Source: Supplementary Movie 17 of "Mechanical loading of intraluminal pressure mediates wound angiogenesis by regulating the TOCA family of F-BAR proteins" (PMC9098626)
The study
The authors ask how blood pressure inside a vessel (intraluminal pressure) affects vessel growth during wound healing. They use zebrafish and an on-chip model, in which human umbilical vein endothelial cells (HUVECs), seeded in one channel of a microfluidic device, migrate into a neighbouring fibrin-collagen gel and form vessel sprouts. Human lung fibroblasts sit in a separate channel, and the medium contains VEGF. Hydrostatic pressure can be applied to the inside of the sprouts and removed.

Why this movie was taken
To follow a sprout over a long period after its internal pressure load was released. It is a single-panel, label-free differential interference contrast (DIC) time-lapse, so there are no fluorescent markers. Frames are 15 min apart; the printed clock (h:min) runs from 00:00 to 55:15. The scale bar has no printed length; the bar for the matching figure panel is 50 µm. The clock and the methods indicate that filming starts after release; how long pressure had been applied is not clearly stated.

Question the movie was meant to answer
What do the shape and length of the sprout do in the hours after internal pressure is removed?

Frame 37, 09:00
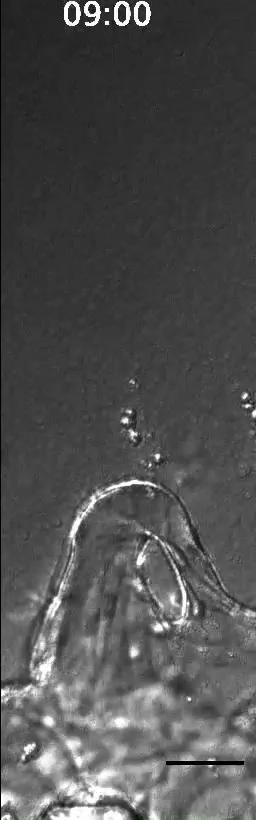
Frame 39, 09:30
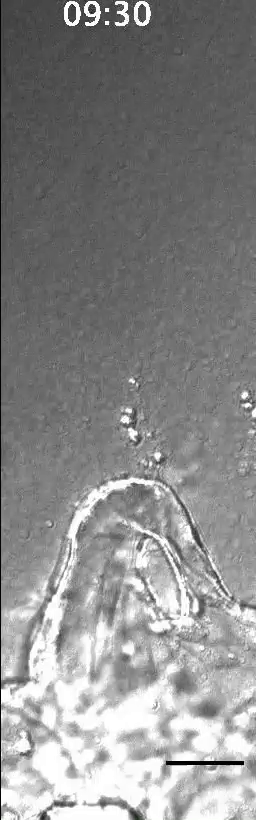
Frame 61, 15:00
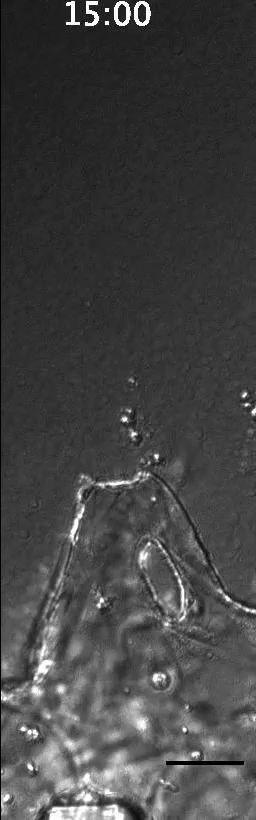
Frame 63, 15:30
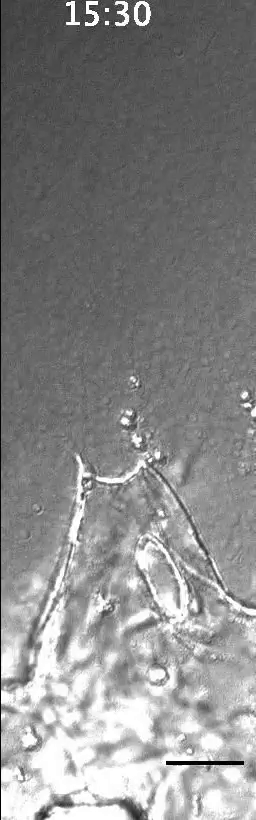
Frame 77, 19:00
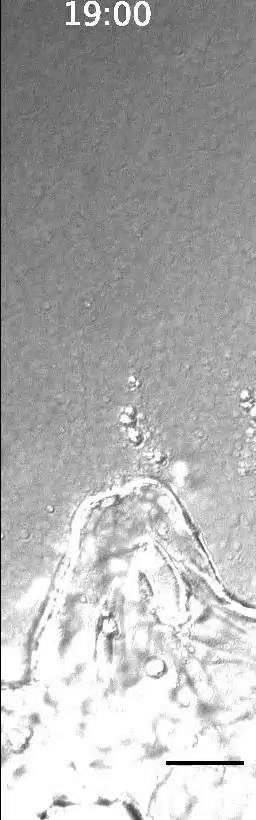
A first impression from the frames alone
The shoulder where protrusions kept failing later produced the successful tip. Seen: this shoulder forms transient corners or spikes at about 04:30, 07:45-08:45 and 13:15-15:45, each lost again. The lasting spike of 27:30-28:15 appears in the contact sheets within roughly 5-10 µm of where the 15:45 spike stood (50 µm bar assumed). Inference: the site seems to be reused rather than chosen afresh. Failed probes may have pre-conditioned the gel there by fibre alignment, local proteolysis or deposited matrix, or one persistently tip-competent cell may live there. The notes treat the failures and the success separately.

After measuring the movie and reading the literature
Lasting vessel tip grew near failed probes
In one vessel sprout recovering from pressure, the lasting tip grew within 10 µm of 5 of 6 failed probes on the same shoulder, but that closeness could be chance; one failed probe pulled the nearby gel inward by roughly 1 µm for about 8 hours, and whether this guided the tip is untested.

After pressure release this sprout rounds up, then probes the gel for about a day before one spike becomes a long new tip. The first reader noticed that the winner rose from the shoulder where earlier spikes had failed.

What is seen. Six failed shoulder events occur: a corner at frames 18-22, spikes at 32 and 36, a sideways probe at 52-55, a loop and spike at 57-65, and a weak corner at 74. The lasting spike begins at frame 111 as a thin process ahead of a smooth wall. In gel-fixed coordinates, 3 of 6 events lie within about 5 µm of its base and 5 of 6 come within 10 µm. The frame-64 spike is 14.8 µm away and its shaft does not overlap. 'Same region' is fair; 'same site' is too strong.

Is that closeness meaningful? The test did not show it. A random position on the front is as near a shoulder failure 11% of the time, and as near any failure 30% of the time. The apex was probed in about eight episodes and never gave the lasting tip. Wall geometry is not a good answer either, because curvature peaked elsewhere just before the success.

Could the gel have been prepared? After one event, frames 57-65, gel texture changed along the spike's path. A point beside it moved inward by 0.6-1.0 µm relative to a lateral control and stayed there to frame 98, about 8 h; noise in far gel is 0.18 µm. The winning shaft lies at the flank of that zone. Against this, a coarser scan found almost no inward shift at the success angle in frames 66-76, texture on the winning path was no different from control by frames 99-109, and gel elsewhere moved too. The other five events were not tested. Whether the shift is permanent or held by tension, and which cell made each probe, cannot be told from DIC.

The paper says only that sprouts extend protrusions and re-elongate on release; Fig. 3j skips the failures. The nearest work, PMC4763258, already shows endothelial sprouts pulling and releasing collagen and switching between protrusions over about 2 h.

I judge ordinary repeated probing likeliest (65%). Gel memory stays a minority possibility (12-15%) resting on one event in one sprout; 0 of 3 other movies opened could test it. Beads, mosaic labels and many sprouts are needed.

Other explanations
1. GEL PRE-CONDITIONING by failed probes (about 15%).
For: after the frame 57-65 event gel at x of about 68-100 px was displaced inward for about 8 h, and the success shaft rises in the flank of that zone.
Against: 1 event only; the shaft is about 10 px from the zone's centre; the angular scan for frames 66-76 did not find the shift at the success angle (0.10-0.15 µm); texture on the success path was no different from control by frames 99-109; gel elsewhere also moved (1.3 µm near mid-front in frames 77-98, low to moderate correlation; 1.75-2.25 px at (112,448) in frames 99-110); the repeatedly probed apex gave no lasting tip. Displacement still growing at frame 110 fits continuing tension as well as permanent change. Alignment, proteolysis and deposited matrix are not testable in DIC.

2. ONE PERSISTENT TIP-COMPETENT CELL (about 12%).
For: a concave notch beside the shoulder is visible from about frame 59 past 110, compatible with a long-lived cell boundary.
Against: no cell marker; the front rearranges at frames 102-110 and the success could belong to another cell. Untested.

3. WALL GEOMETRY makes a corner there (about 6%).
For: the shoulder is broadly convex.
Against: curvature peaked elsewhere just before the success.

4. ARTEFACT (about 2%): drift, exposure flicker or compression.
Against: drift corrected, spikes visible at full resolution and most over several frames, neighbouring gel stays correlated.

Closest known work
Nearest: PMC4763258 (opened by passages). Same: endothelial sprout lamellipodia pull, release and push collagen; the tip switches heading from a retracting branch to a persisting one; released fibres recover. Differs: about 2 h, fluorescent beads in collagen, no later tip beside a failed site. Left as possibly new: a gel shift that outlasts a failed probe by about 8 h, from 1 event.

PMC6946139 (opened by passages). Same: HUVEC sprouts extend and retract protrusions with correlated matrix displacement. Differs: minutes; no return to earlier sites in the passages read.

PMC4499882 (opened by passages). Same: pulsatile pulling and retraction; tension aligns collagen into microtracks that favour further migration. Differs: epithelial and cancer cohorts, no failed-then-successful site.

PMC10721650 (abstract only): matrix plasticity regulates endothelial outgrowth.

PMC12702683 (abstract only): zebrafish tip cells extend and retract protrusions in a non-directional phase before a directional one.

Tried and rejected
Automatic tracing of the front follows the wall but not thin spikes, so bases and tips were hand-marked on registered frames, unblinded. A detector of structure outside the front was swamped by exposure flicker and debris. The angular displacement scan is unreliable near the wall and debris (correlation often below 0.7) but at -15 and -20° in frames 66-76 (0.78-0.85) it did not show the inward shift, which counts against the imprint. Gel pull at the apex could not be measured (correlation 0.24-0.45 at 10-15°, frames 66-76); the debris itself moved 0.5 px or less. Early loss of texture at (75,465) coincides with a small body moving away and was not counted. The earlier '11 h' persistence was shortened to about 8 h because frames 99-110 overlap another process. A last literature search was refused: no calls left.

